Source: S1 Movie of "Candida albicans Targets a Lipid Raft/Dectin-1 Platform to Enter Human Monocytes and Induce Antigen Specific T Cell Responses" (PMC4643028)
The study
The authors take CD14+ monocytes from the blood of healthy donors, mix them with C. albicans, and test what cholesterol-rich membrane microdomains (lipid rafts) and the β-glucan receptor Dectin-1 do in uptake of the fungus and in later immune responses.

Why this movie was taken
It is the live recording of stimulated monocytes without any raft-disrupting drug; other movies show drug-treated cells. Green: heat-killed C. albicans labelled with FITC. Red: Dectin-1 (antibody plus Cy3 secondary). Magenta: Alexa647-cholera toxin B subunit, which binds the raft marker GM-1. Grey: DIC, showing cell shape. Monocytes were stained live and held with the fungus on ice for 30 min (1:3 ratio), then plated in warm medium; recording began 10-20 min after plating. Single confocal slice, 1 min interval, about 2 h; no clock is printed. The scale bar is unlabelled; it is 5 µm in the matching figure.

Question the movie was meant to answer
Where are the Dectin-1 and raft-marker signals in monocytes over time in the presence of the fungus, and are fungal cells taken up?

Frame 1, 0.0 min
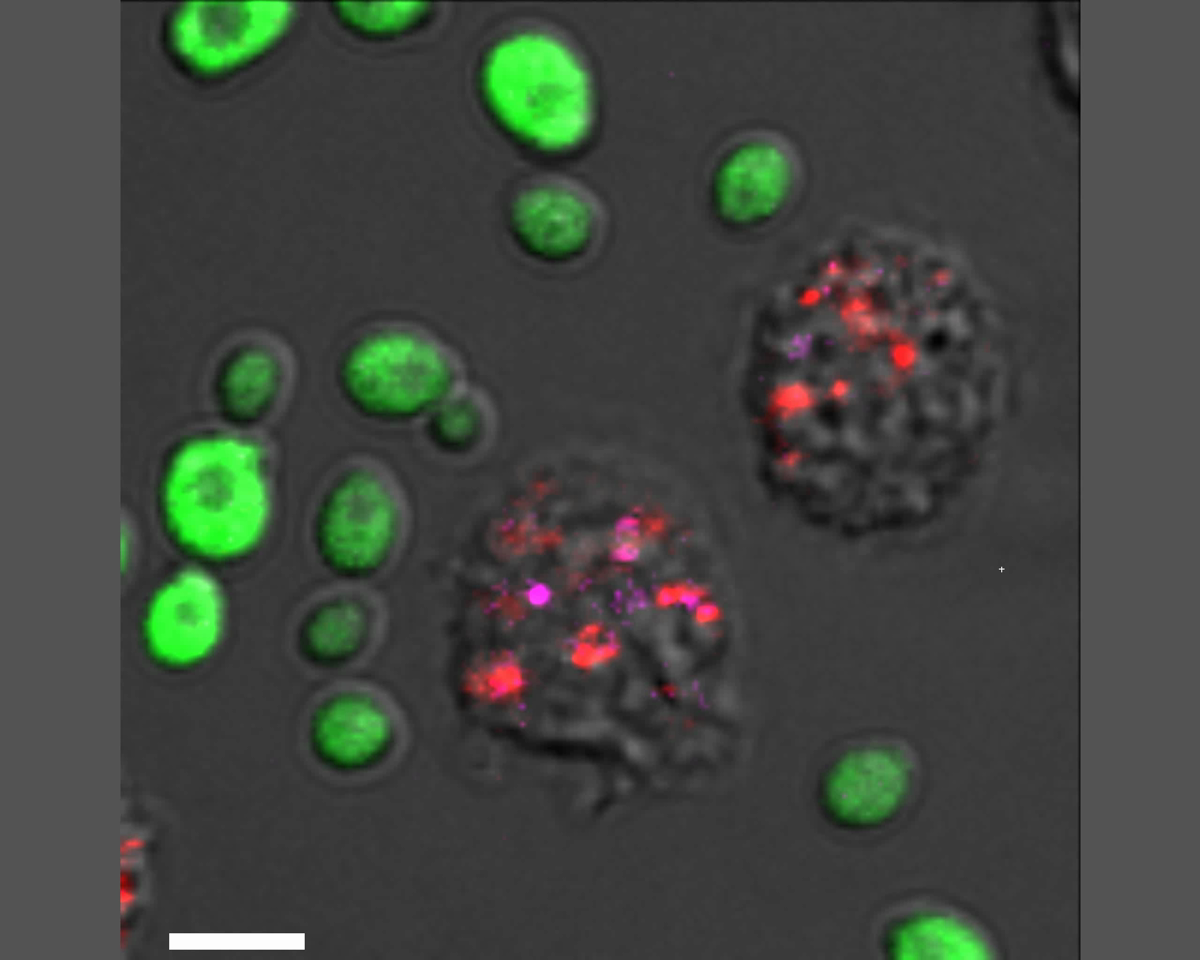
Human monocytes are meeting heat-killed *Candida albicans* yeast. Heat disrupts the outer mannan layer and exposes β-glucan, the Dectin-1 ligand; dead yeast cannot grow or form hyphae, so capture depends on the monocytes. In other work, Dectin-1 clustering on a particle triggers Src-family and Syk signalling, and actin pushes membrane around the particle to form a phagosome. Rafts, marked here by cholera toxin B bound to GM-1, may concentrate the receptor and its kinases. The movie asks whether both signals gather where yeast is taken up.

At this point, uptake is not visible: two monocytes, roughly 10 µm across, contain no labelled yeast in this slice, although several yeasts lie within a few micrometres of the central cell. That cell has an irregular, ruffled margin on one side, suggesting active membrane, while its neighbour is rounder. Dectin-1 is already in discrete patches rather than an even rim, with no cup facing a yeast. GM-1 is sparser, and in the central cell some of it touches or overlaps Dectin-1. These patches could be surface clusters or early endosomes, since warming began 10–20 minutes ago; antibody and multivalent toxin may also have promoted clustering, so patches alone do not show a response to fungus.

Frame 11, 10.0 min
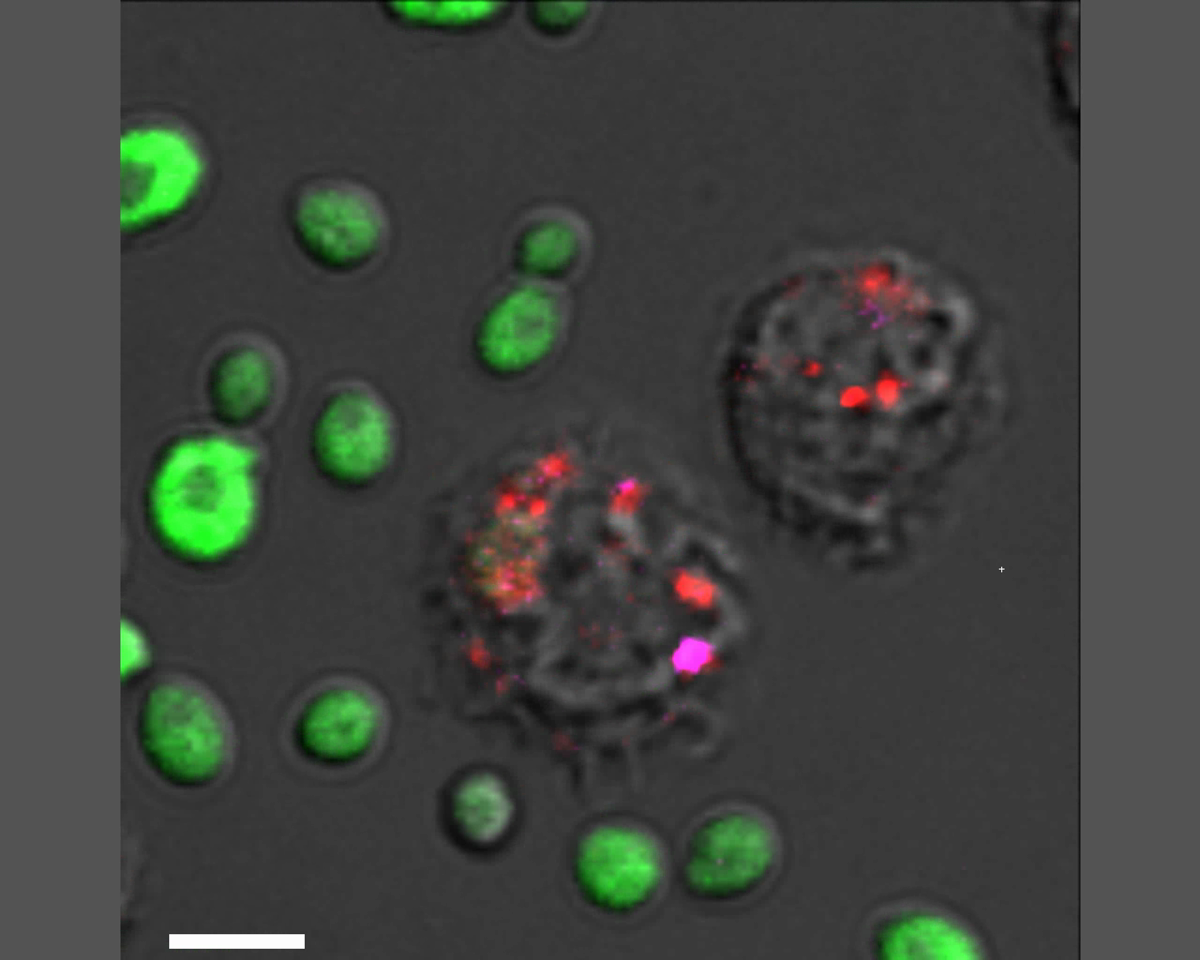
The central monocyte has captured a budding yeast, most likely by phagocytosis. The pair drifted close with its bud facing the cell. At 6 minutes a thin process reached the bud, and by 7 the cell had wrapped the bud and lifted the mother, with three bright Dectin-1 clusters packed at the bud, as expected where receptor meets β-glucan. By 8 minutes mother and bud lay within the cell outline, beneath a ruffled margin. This speed fits actin-driven engulfment, although one slice cannot show that the phagosome has sealed.

The yeast stays in place while its FITC dims: the mother's signal falls to well under half between 8 and 10 minutes, yet its oval outline can still be made out, and free yeast do not fade this fast. Acid quenching of FITC in a sealed, acidifying phagosome is the likeliest cause, since heat-killed C. albicans phagosomes in mouse macrophages acidify within about 2–4 minutes of engulfment (PMC4324242); a focus shift could contribute, but digestion is unlikely this soon. By 10 minutes Dectin-1 puncta speckle the mother itself.

A little GM-1 accompanied Dectin-1 at the capture site, but the brightest GM-1 patch sits on the far side of the cell, so wholesale raft recruitment to the yeast is not evident. The neighbouring monocyte came very close to another budding pair at 2–3 minutes without taking it up, so proximity alone is not enough.

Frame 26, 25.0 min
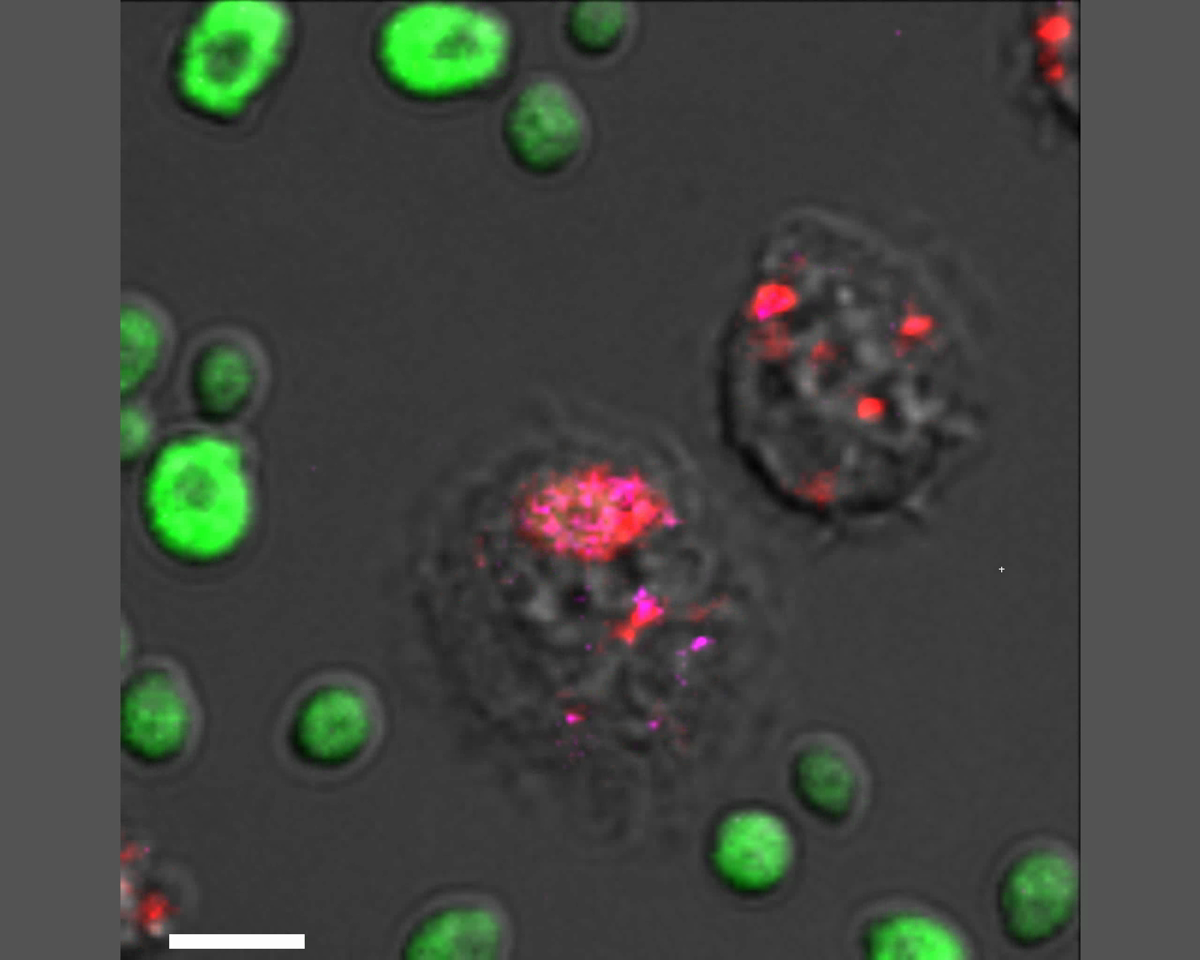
The central monocyte is concentrating Dectin-1 and then GM-1 around its captured yeast, which is still inside. Dectin-1 goes from scattered patches at 10 minutes to a yeast-sized cluster of about 10–12 µm² within 1–2 minutes, and then grows only slightly. GM-1 follows more slowly, barely present at 12 minutes, plainly mixed in by 15 and still increasing at 25. This revises my earlier doubt about raft recruitment: the marker accumulates, but mostly after engulfment and after Dectin-1.

Dim FITC persists as an oval beneath the markers, with a round outline at one end that fits the bud. The two markers therefore cover a mother cell and bud, making the structure a phagosome, not just a pile of endosomes. The markers speckle the whole face of the yeast, not only its rim, so the optical section probably takes in membrane above or below it. With the yeast still resolved, acidification explains its dim FITC better than loss of focus does.

The bright GM-1 patch on the far side is gone by 13 minutes, but another appears there at 19, so it need not have been spent on the phagosome. Free yeast stay unlabelled, arguing against stain simply sticking to fungus. The yeast-free neighbour keeps only shifting, separate patches, so the large assembly accompanies capture. The central cell has also spread, with a broader, thinner margin.

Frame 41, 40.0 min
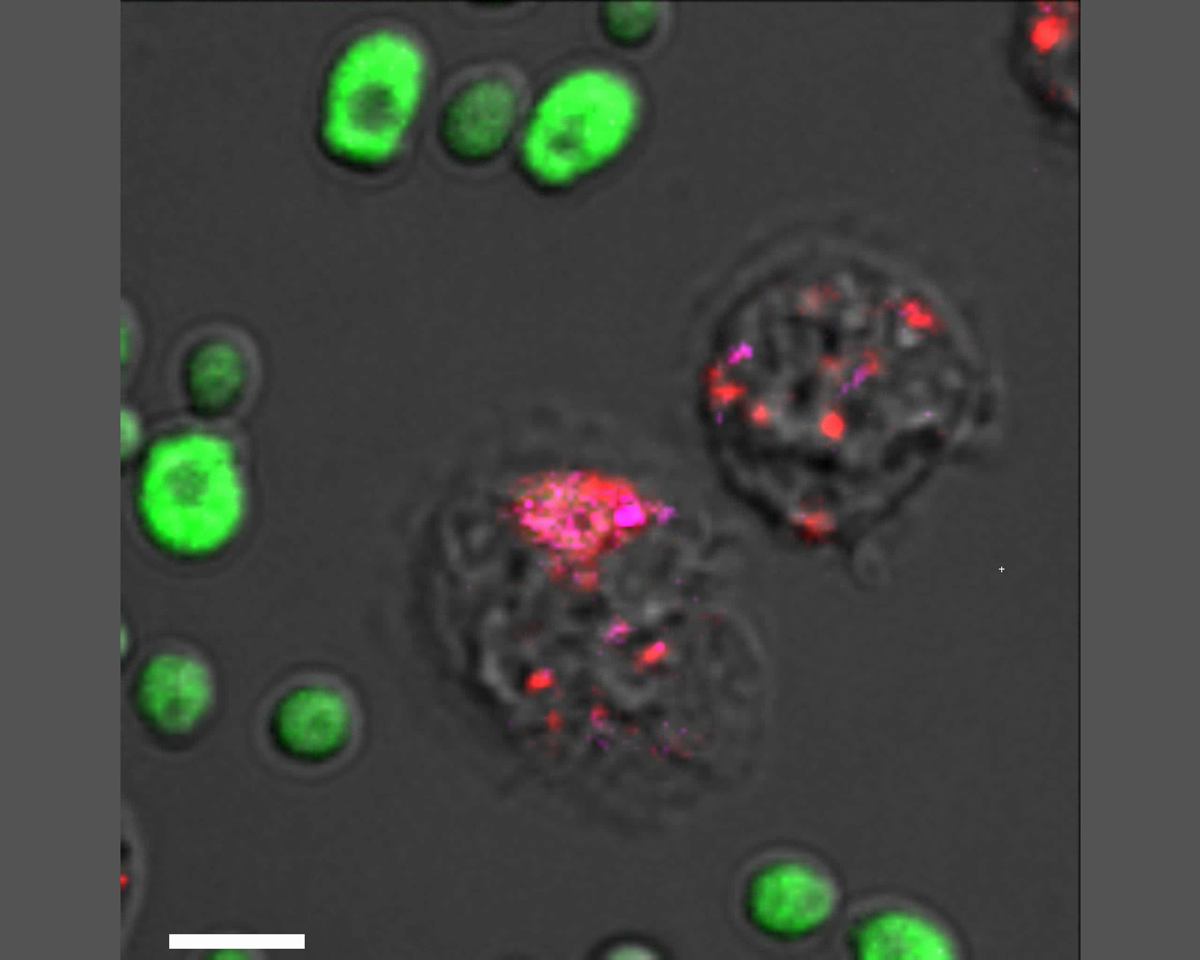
The central monocyte is maintaining the Dectin-1/GM-1 assembly around its captured yeast rather than dispersing it. From 25 to 40 minutes it stays yeast-sized and in place, while smaller patches elsewhere rearrange within minutes. A dim oval the size of the mother yeast, with a darker centre like that of free yeast, remains inside it, so this is most likely ligand-held receptor on the phagosome; packed endosomes alone would not outline a yeast.

GM-1 is becoming less even within it: a bright focus persists from about 30 minutes at the edge nearest the neighbouring monocyte. That edge lies just beyond the mother oval, at the end where the bud was taken in, so GM-1 may be concentrating on membrane around the bud or its neck. Local raft coalescence or fusion of a toxin-labelled vesicle could produce this.

Another bright GM-1 cluster appears at the opposite side of the cell at 30 minutes and lies near the margin at 35, close to a free yeast. By 38 minutes that cluster is gone and no new yeast is inside; since GM-1 clustered before the yeast was adjacent, it need not be a response to it. The neighbour remains yeast-free, with small, mostly separate Dectin-1 and GM-1 patches.

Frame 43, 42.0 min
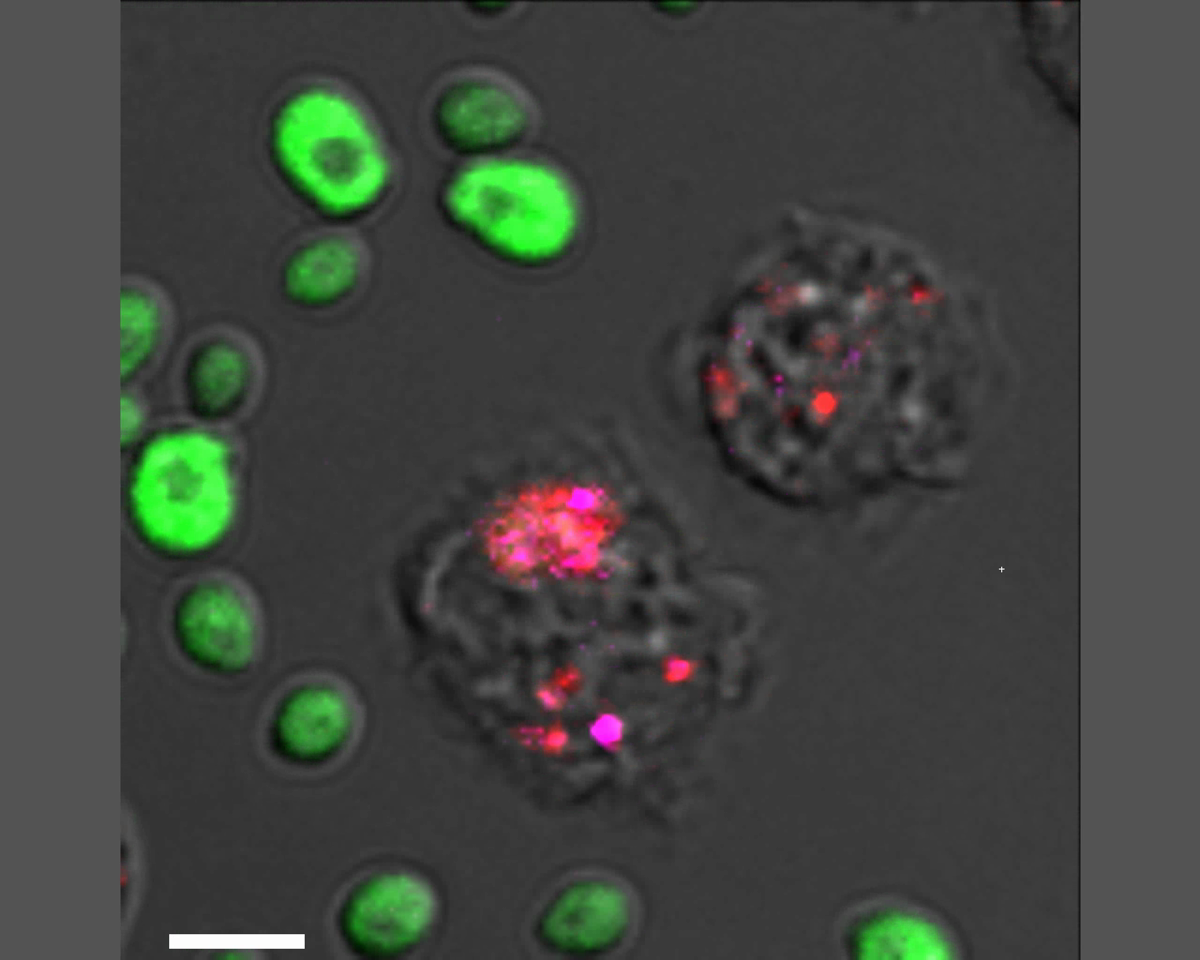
The central monocyte is keeping its Dectin-1/GM-1 assembly at the capture site while it remodels its membrane elsewhere. The assembly shifts by only about 1 µm and becomes a little more compact. At 42 minutes its brightest GM-1 focus has moved from the side edge to the outer edge, so the raft marker is held there but not locked in place. The structure may have turned, or GM-1 may have redistributed within it.

On the far side, GM-1 goes from small patches to a bright, compact spot with little Dectin-1, while nearby Dectin-1 patches carry some GM-1. Rafts or toxin-labelled endosomes could be coalescing there, or one vesicle could be travelling outward or entering focus. As no yeast touches that side, the spot again needs no fungal contact.

Ruffles replace part of the cell's smooth, thin margin, consistent with active actin, but no further yeast is taken up. Free yeasts drift, and the neighbour stays yeast-free with separate patches.

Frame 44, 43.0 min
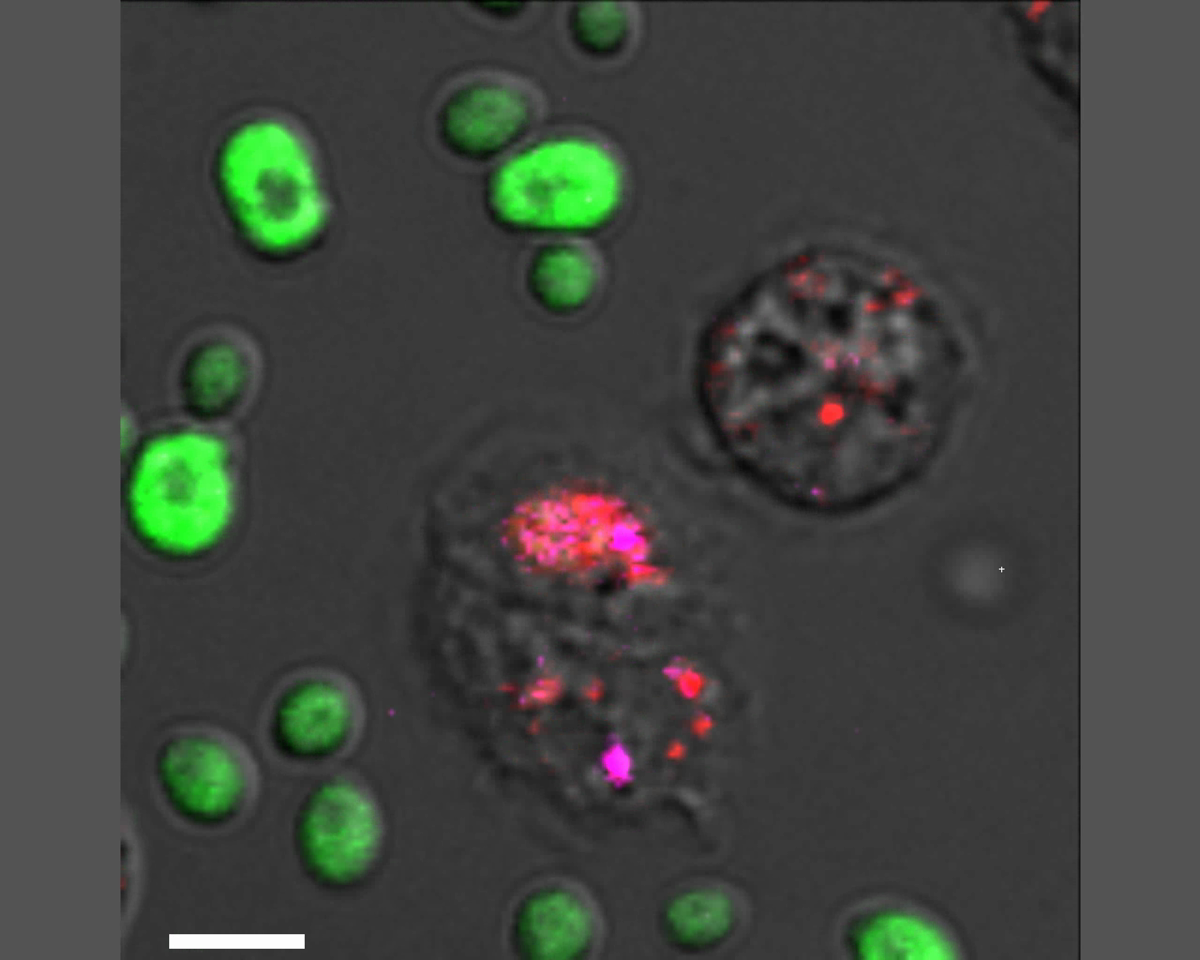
The central monocyte still holds its Dectin-1/GM-1 assembly at the capture site, shifting it only about 1 µm toward the neighbour as it becomes a tighter oval. The brightest GM-1 focus swings from the outer edge back to the side facing the neighbour. This could be a whole phagosome turning inside the cell, but the fine mottling is too changeable to follow, so GM-1 moving within the assembly remains possible.

On the far side, the compact GM-1 spot persists and moves about 1 µm toward the margin, still largely without Dectin-1. That favours one travelling vesicle or membrane cluster over fresh coalescence.

The central cell's side ruffle flattens and a smooth, thin margin lies beyond the assembly, while the neighbour loses its irregular fringe and looks rounder. Both changes fit rapid actin remodelling, although a small focus shift could contribute. Free yeasts drift without contacting either cell, and no new uptake is visible.

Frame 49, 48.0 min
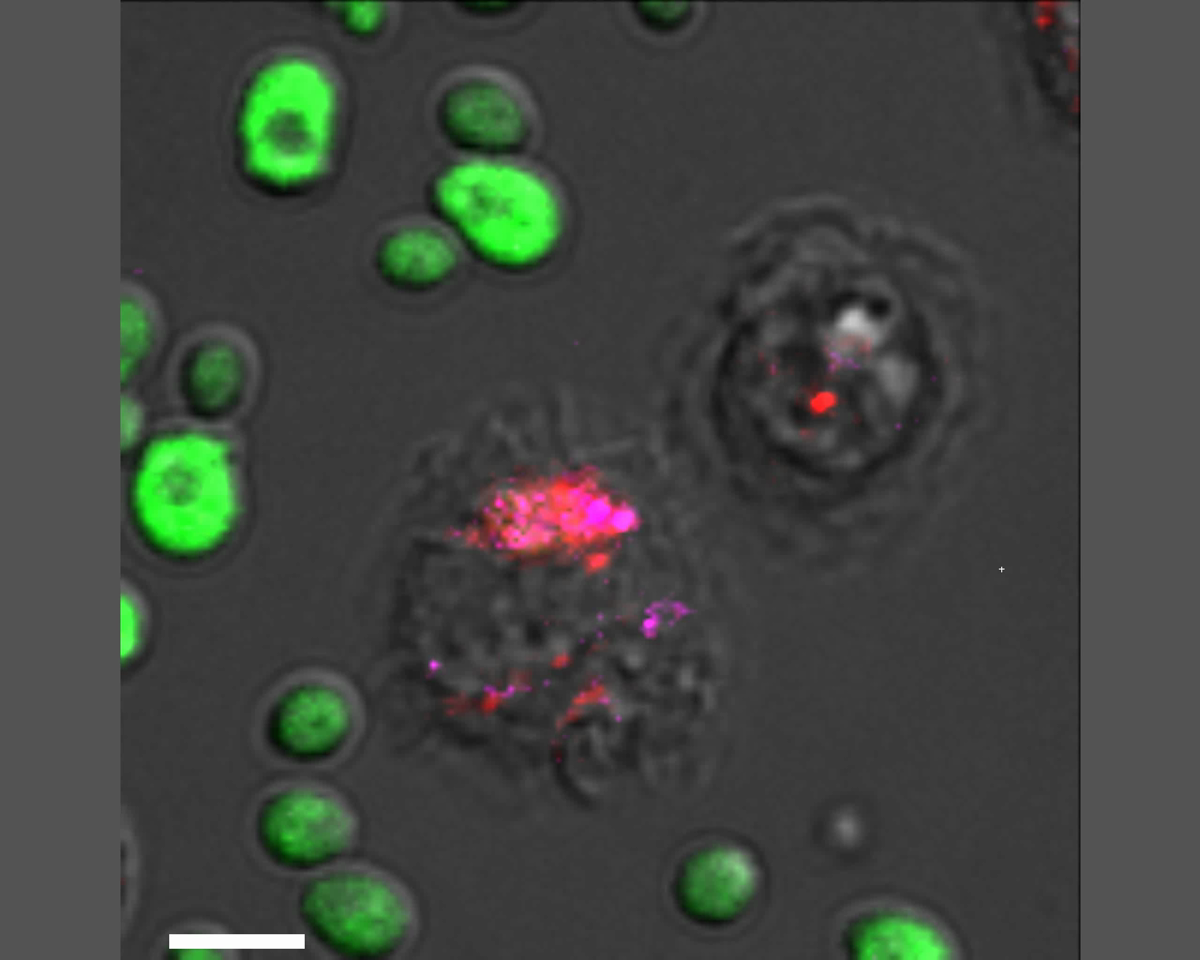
The central monocyte keeps its Dectin-1/GM-1 assembly, but the structure swings and changes outline from minute to minute. Its long axis tilts by 46 minutes and then levels out, with the bright GM-1 focus staying at or near the neighbour-facing end. This favours the whole structure turning over GM-1 roaming within it. By 48 minutes it is narrower with a ragged end; a yeast is stiff, so the slice is probably crossing it differently, or looser endosomes are attached.

The far-side GM-1 spot is gone by 44 minutes, leaving small, shifting patches. It either dispersed or left focus. By 48 minutes some Dectin-1 forms streaks along a membrane fold.

A free yeast drifts near the central cell, comes close to a pointed protrusion of the neighbour at 46 minutes, then drifts away uncaptured. The neighbour ends with a broad ruffled skirt, consistent with actin-driven spreading, and has lost most peripheral Dectin-1 patches from this slice, though one inner spot persists.

